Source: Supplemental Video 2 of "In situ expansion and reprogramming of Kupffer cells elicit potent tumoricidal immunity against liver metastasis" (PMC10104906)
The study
The authors inject E. coli carrying plasmids into the blood of mice, image the living liver, and test whether the bacteria can serve as vehicles to deliver gene-editing machinery to Kupffer cells, the resident macrophages of the liver sinusoids.

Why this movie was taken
It is part of testing ClearColi, an E. coli strain with genetically attenuated LPS, as a substitute for the TOP10 strain. It is spinning disk confocal intravital imaging of the liver of an anaesthetised mouse given ClearColi intravenously (10^9 CFU in the related text; the dose for this movie is not stated). Green: ClearColi. Red: Kupffer cells labelled for F4/80. Yellow is where green and red overlap. The methods describe ClearColi tagged with mCherry, so green may be a display colour. Single panel after a title card. The clock reads hours:minutes:seconds and ends at 0:28:25; its zero point is not stated. Scale bar 50 µm.

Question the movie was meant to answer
Where are the injected bacteria in the liver relative to the F4/80-labelled cells, and how does this change over time?

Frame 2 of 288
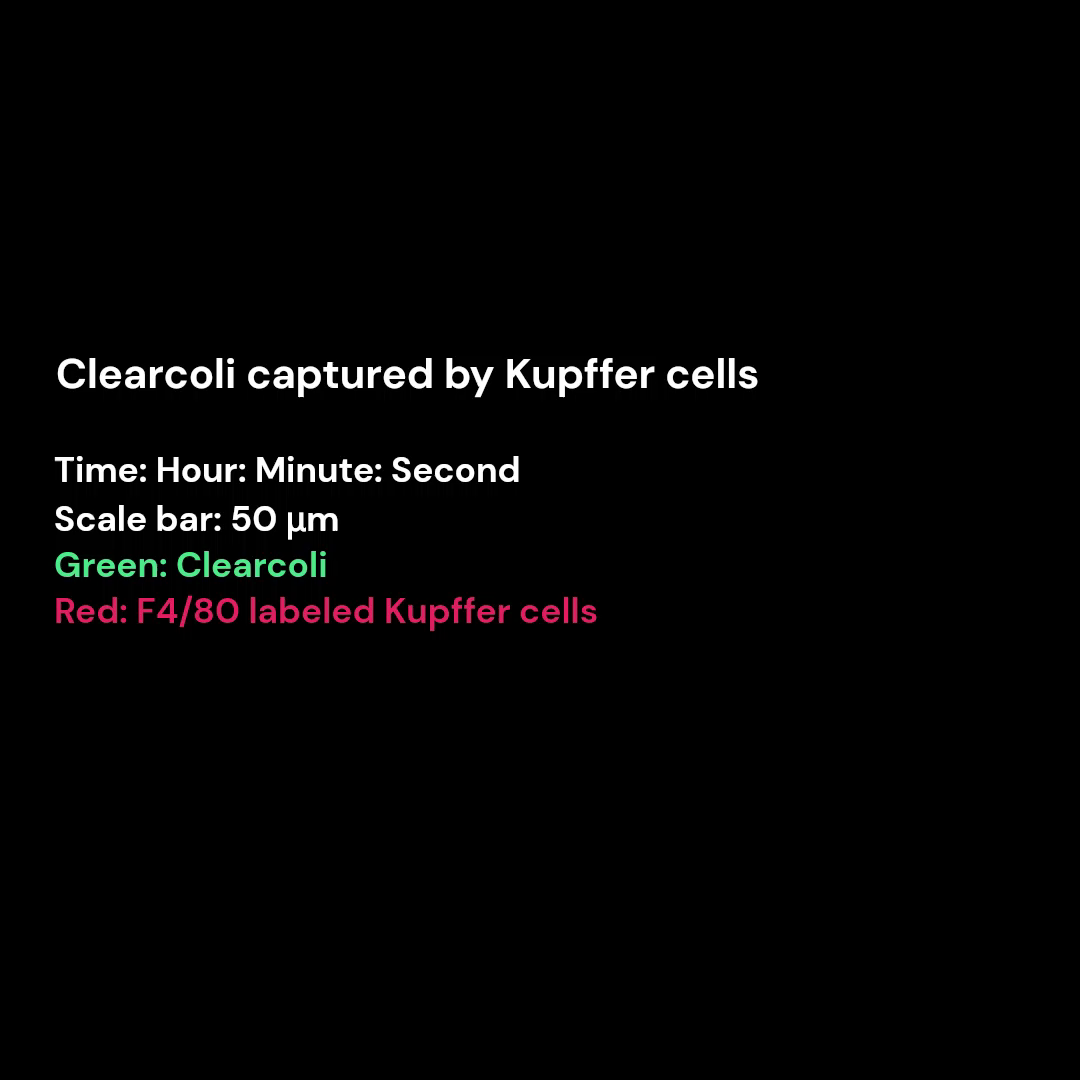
Kupffer cells are macrophages anchored inside the liver sinusoids, where slow blood flow brings circulating particles against their surfaces. From other work, they remove most blood-borne bacteria within minutes: scavenger and complement receptors, including CRIg, catch bacteria under flow, and the cells then engulf them and break them down in acidifying phagosomes. Sinusoidal endothelium and neutrophils can also hold bacteria, so arrest in the liver does not by itself identify the captor.

The experiment puts ClearColi into this filter. Its LPS is cut down to lipid IVA, which fails to activate human TLR4/MD-2 but can still act as an agonist in mouse cells (PMC3962135, PMC4404585). In this mouse, inflammation may therefore be reduced rather than absent. The altered surface might also change recognition, so a delivery vehicle for Kupffer cells must still be shown to reach them. Bacterial signal that stops and stays on F4/80-positive cells would support capture; bacteria that keep flowing or lodge elsewhere would argue against it. Since F4/80 marks the macrophage surface, overlap alone cannot separate bound from swallowed bacteria, or show that plasmid cargo is delivered.

The liver's state is still unknown, because this frame is only the title card. Its wording, "captured by Kupffer cells", is the authors' conclusion, to be tested against the tissue frames.

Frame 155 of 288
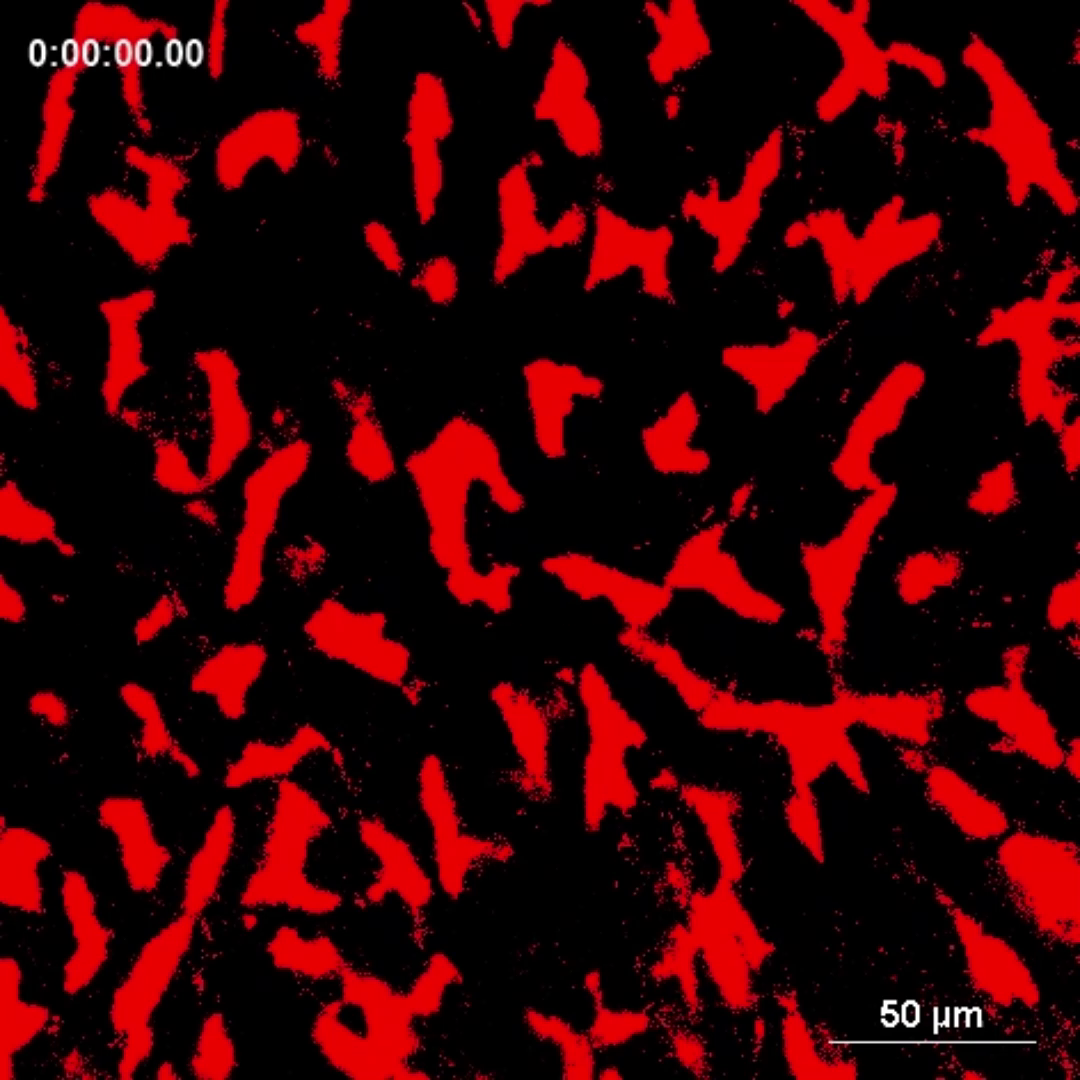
The Kupffer cell filter is in place but holds no detectable ClearColi at clock zero: the F4/80 signal marks dozens of macrophages across roughly 260 µm of liver, and none carries bacterial signal. This gives a baseline for later capture, and suggests that recording began before bacteria reached this region in detectable numbers, though the zero point is unstated and the hard-thresholded display could hide faint ones.

Many cells are stretched to 20–50 µm and forked, as expected of macrophages moulded to narrow, branching sinusoids and reaching arms into the flow. The unlabelled gaps are probably mostly hepatocyte plates, plus sinusoid stretches without a macrophage. A mouse sinusoid is typically a few hundred micrometres long, so at this spacing a bacterium would probably pass several Kupffer cells on its way to the central vein, giving repeated chances of capture. Where neighbours seem to touch, one continuous patch may be more than one cell.

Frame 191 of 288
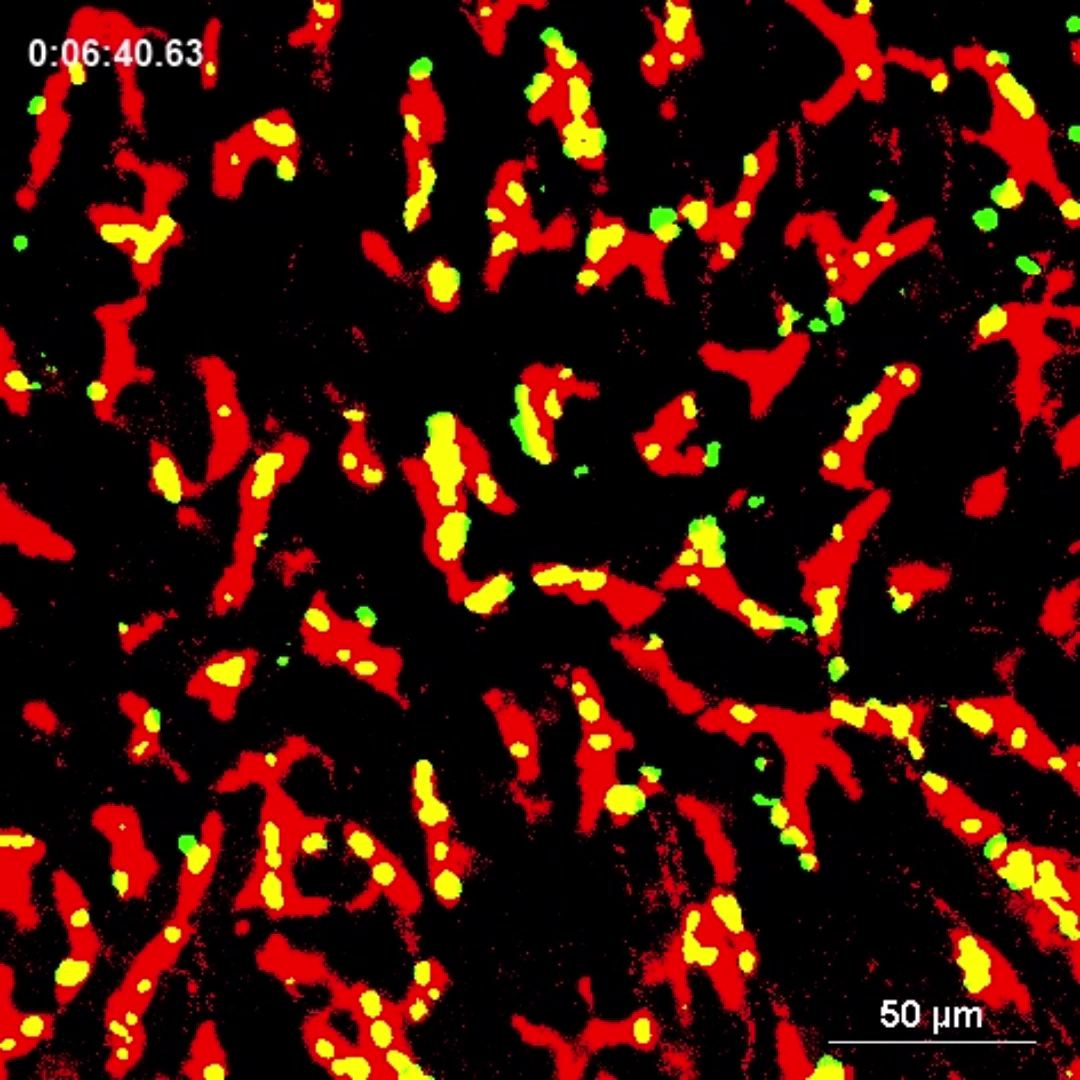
Kupffer cells are catching ClearColi from the blood and holding it. The region is still clear at 54 s and a few bacteria appear by 1:22, some at macrophage edges. The main burst follows within half a minute: by 1:52 about 70% of well-separated F4/80-positive cells carry bacteria, and by 2:54 more than 80% do. This confirms that recording began before detectable arrival. Many deposits then keep their place on the same cell for minutes, which means firm arrest rather than passage. Attenuated LPS therefore does not prevent capture; complement or scavenger receptors probably do the catching, though no receptor is tested here.

After the burst, loading slows but continues. Bacterial area grows by more than half between 2:54 and 6:40 while few additional cells become loaded, so later bacteria mostly land on or beside macrophages that already hold some, enlarging and merging their deposits. Supply is probably falling, since many cells keep bare surface and a few hold nothing; uneven sinusoidal flow could explain the difference between cells. A minority of bacteria lie outside F4/80 signal, perhaps on endothelium, neutrophils or dim macrophage processes. Whether the overlapping bacteria are bound or engulfed remains open.

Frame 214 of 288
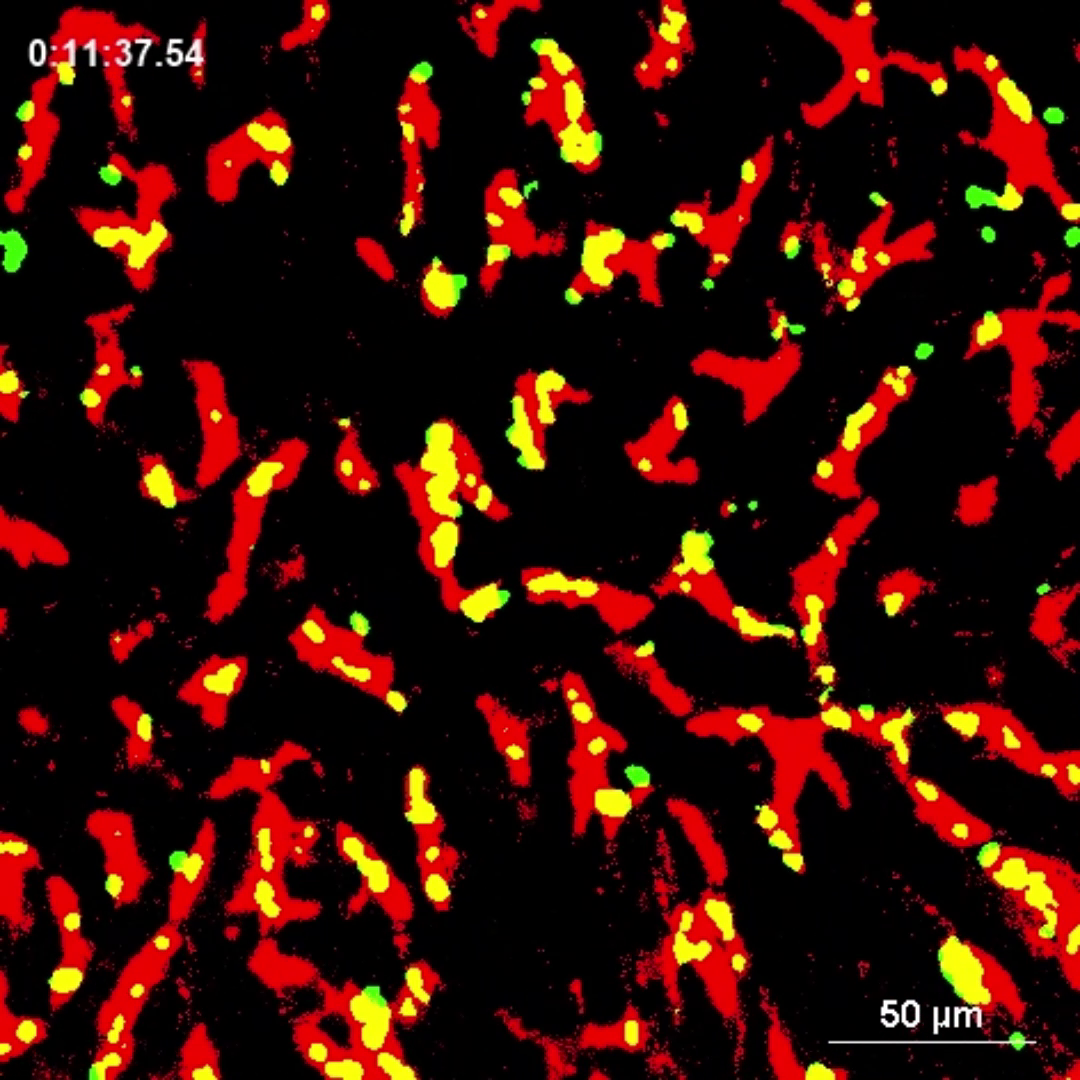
Kupffer cells have moved from catching ClearColi to holding and possibly enclosing it. Most deposits stay on the same macrophages for the full five minutes, and few cells that were empty gain any, so local supply is probably low, although a cluster on one lower cell does enlarge from about 8:18 and stays large.

Some bacteria at cell margins come to overlap F4/80. A strand projecting from one macrophage's tip is only about half covered until 8:51, then almost 90% covered by 10:31. Bacteria along a branch of the star-shaped cell change similarly but earlier, mainly between 6:40 and 8:18. Macrophage membrane spreading around bound bacteria, or pulling them in, would produce this over minutes; a slight focus shift or thresholding could too, so engulfment remains unproven.

Bacteria outside F4/80 behave differently: several appear or vanish between frames, while one beside a loaded cell persists uncovered. Brief endothelial attachment or crawling, unlabelled neutrophils could explain the mobile ones. Total bacterial area peaks near 9 to 10 min, then drops by about a tenth in one step by 10:31 and only partly returns. Such an abrupt change across many cells suggests a change in focus or display more than digestion, so breakdown is not evident.

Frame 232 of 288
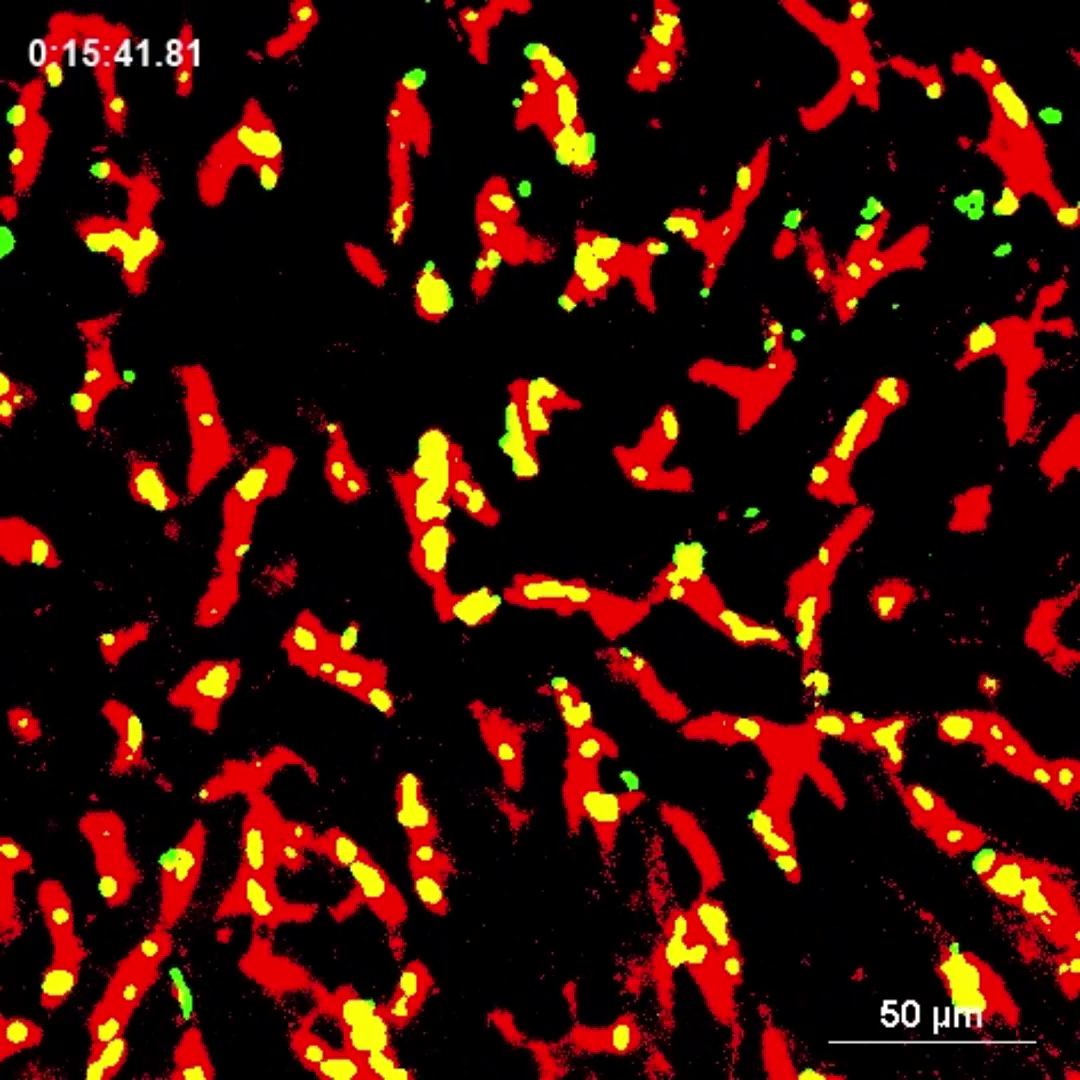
Kupffer cells are still holding ClearColi and seem to be drawing in bacteria at their edges. The clearest case is the loaded macrophage left of centre. A deposit on its margin is about 40% covered by F4/80 at 11:37 and over 80% by 15:41, when F4/80 reaches around it as a small bump. It also shifts nearly 2 µm toward the cell body relative to a neighbouring deposit that stays fully covered. Gaining cover while moving inward fits membrane spreading or pulling the bacteria in, and is harder to blame on a focus shift. It strengthens the case for engulfment, but F4/80 cannot show that a phagosome has closed. Across the field, bacterial area outside strong F4/80 falls by about a quarter by 15:05, although near the upper right some deposits lose overlap.

New contacts are few and not always firm. At the left edge, a deposit overlaps a previously empty cell at 13:55, sits on its border at 14:30 and is absent at 15:05; bacteria overlap the cell again at 15:41. Contact there is brief or repeated rather than secure capture. Bacterial streaks about 14 µm long appear in single time points near the lower edge at 13:55 and beside a dim F4/80 patch at 15:41, perhaps moving clumps or unlabelled leukocytes carrying bacteria. No general loss of signal yet indicates breakdown.

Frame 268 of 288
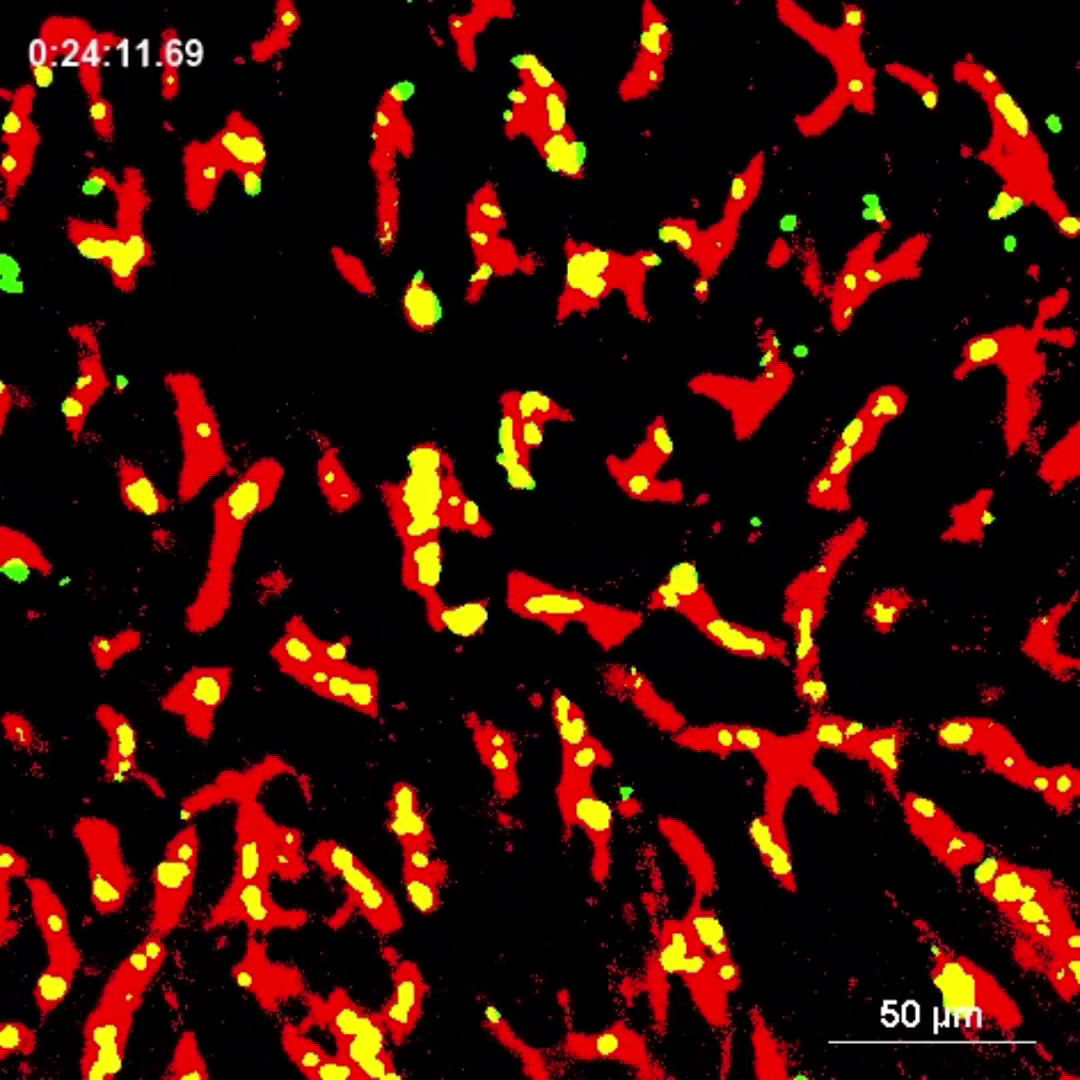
Kupffer cells keep most of their ClearColi for another 8.5 minutes and extend the edge-drawing trend. The cluster at the tip of the macrophage right of centre starts with bacteria fringing it beyond the F4/80 signal; that fringe shrinks unevenly and is nearly gone by 24:11. Bacteria at the tip of the cell below also gain overlap, by about 18:03. Membrane advancing over attached bacteria probably explains both, although tissue drift could alter focus and closed phagosomes still cannot be seen. On one upper-central macrophage, lobes of bacterial signal come together into a single mass between 22:20 and 24:11, as gathering phagosomes or surface clumping would produce.

New contacts are rare but one can be followed. Bacteria reach the lower margin of an empty cell on the right by 17:28, lie at its side by 18:41, are almost uncovered at 19:53, and are about three-quarters covered by 24:11. The opposite happens at the left-edge cell: an uncovered clump beside it by 16:52 joins its deposit by 18:41, and F4/80 overlap there falls from over 90% to about a quarter. The earlier streak was gone by 16:17, so it was passing or briefly held. Retained signal gives no clear sign of breakdown, but fluorescent protein can outlast bacterial death.

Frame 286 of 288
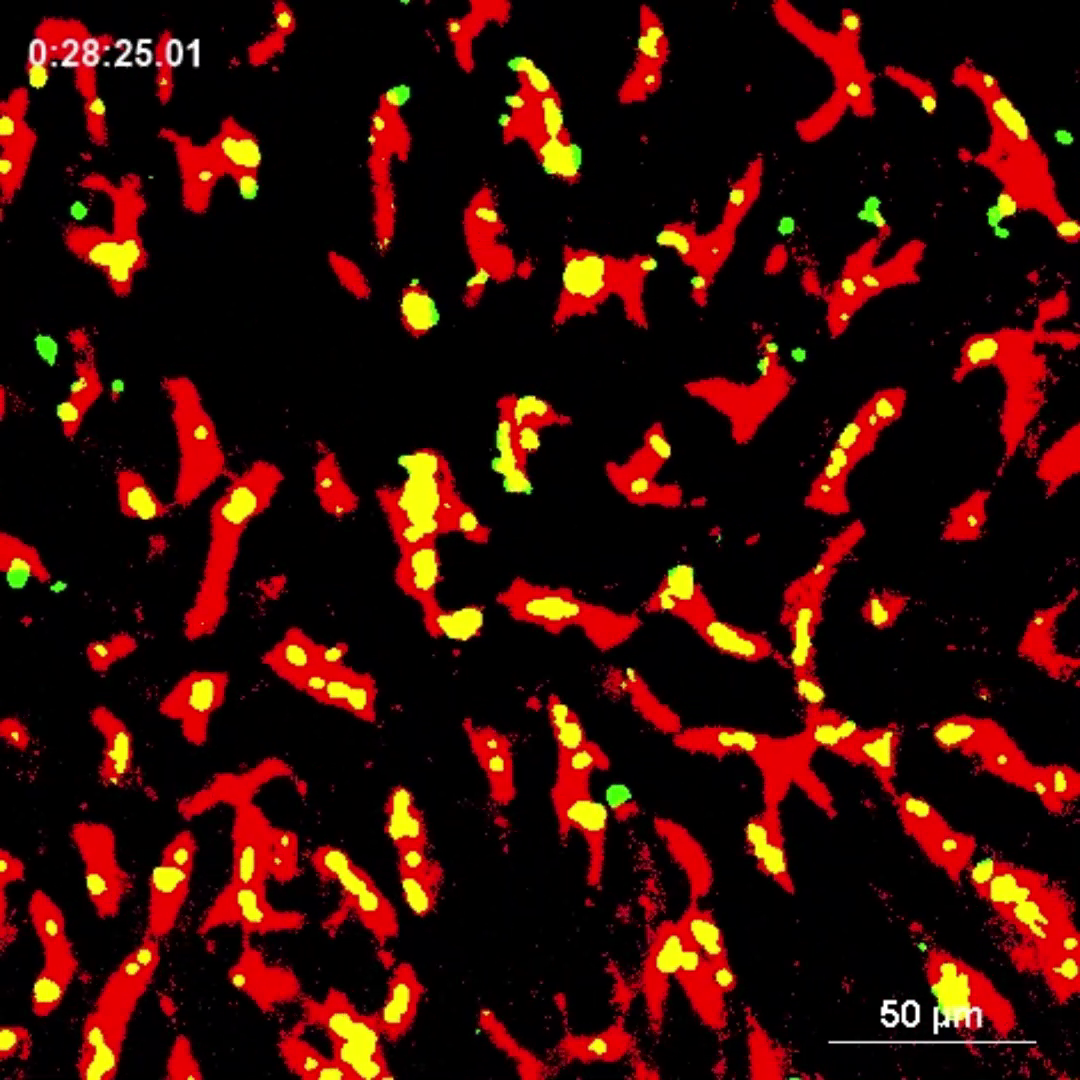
Kupffer cells keep most of their ClearColi, but individual bacteria are now seen leaving them or moving without them. At the upper left, a deposit that had sat on a macrophage's process tip separates from it between 24:11 and 24:48, ends several micrometres away and loses all F4/80 overlap, so attachment there was not final. At the left edge, a larger uncovered clump, still partly outside the field at 24:11, travels inward and changes from elongated and bent to compact. It moves about 13 µm in the last three minutes. At roughly 4 µm/min it is far too slow for sinusoidal flow or swimming E. coli, but plausible for a crawling leukocyte, a behaviour known in liver sinusoids (PMC7527534). An unlabelled leukocyte is therefore probably carrying it, though no marker shows this. Another uncovered deposit, near the lower centre, roughly triples in area while staying outside F4/80.

On the right, bacteria at one macrophage's edge become fully covered but shrink, are undetected at 26:35 and 27:11, and a small spot then appears inside the cell. Uptake with partial loss, or a focus change, could explain this. A deposit at one lower cell's tip swells until about 26 min and is nearly gone by 28:25. Bacterial area ends about a fifth below its 9 to 10 min peak, while F4/80 area falls about a tenth. Compaction, bleaching, focus and breakdown cannot be separated, so killing and cargo delivery remain unshown.

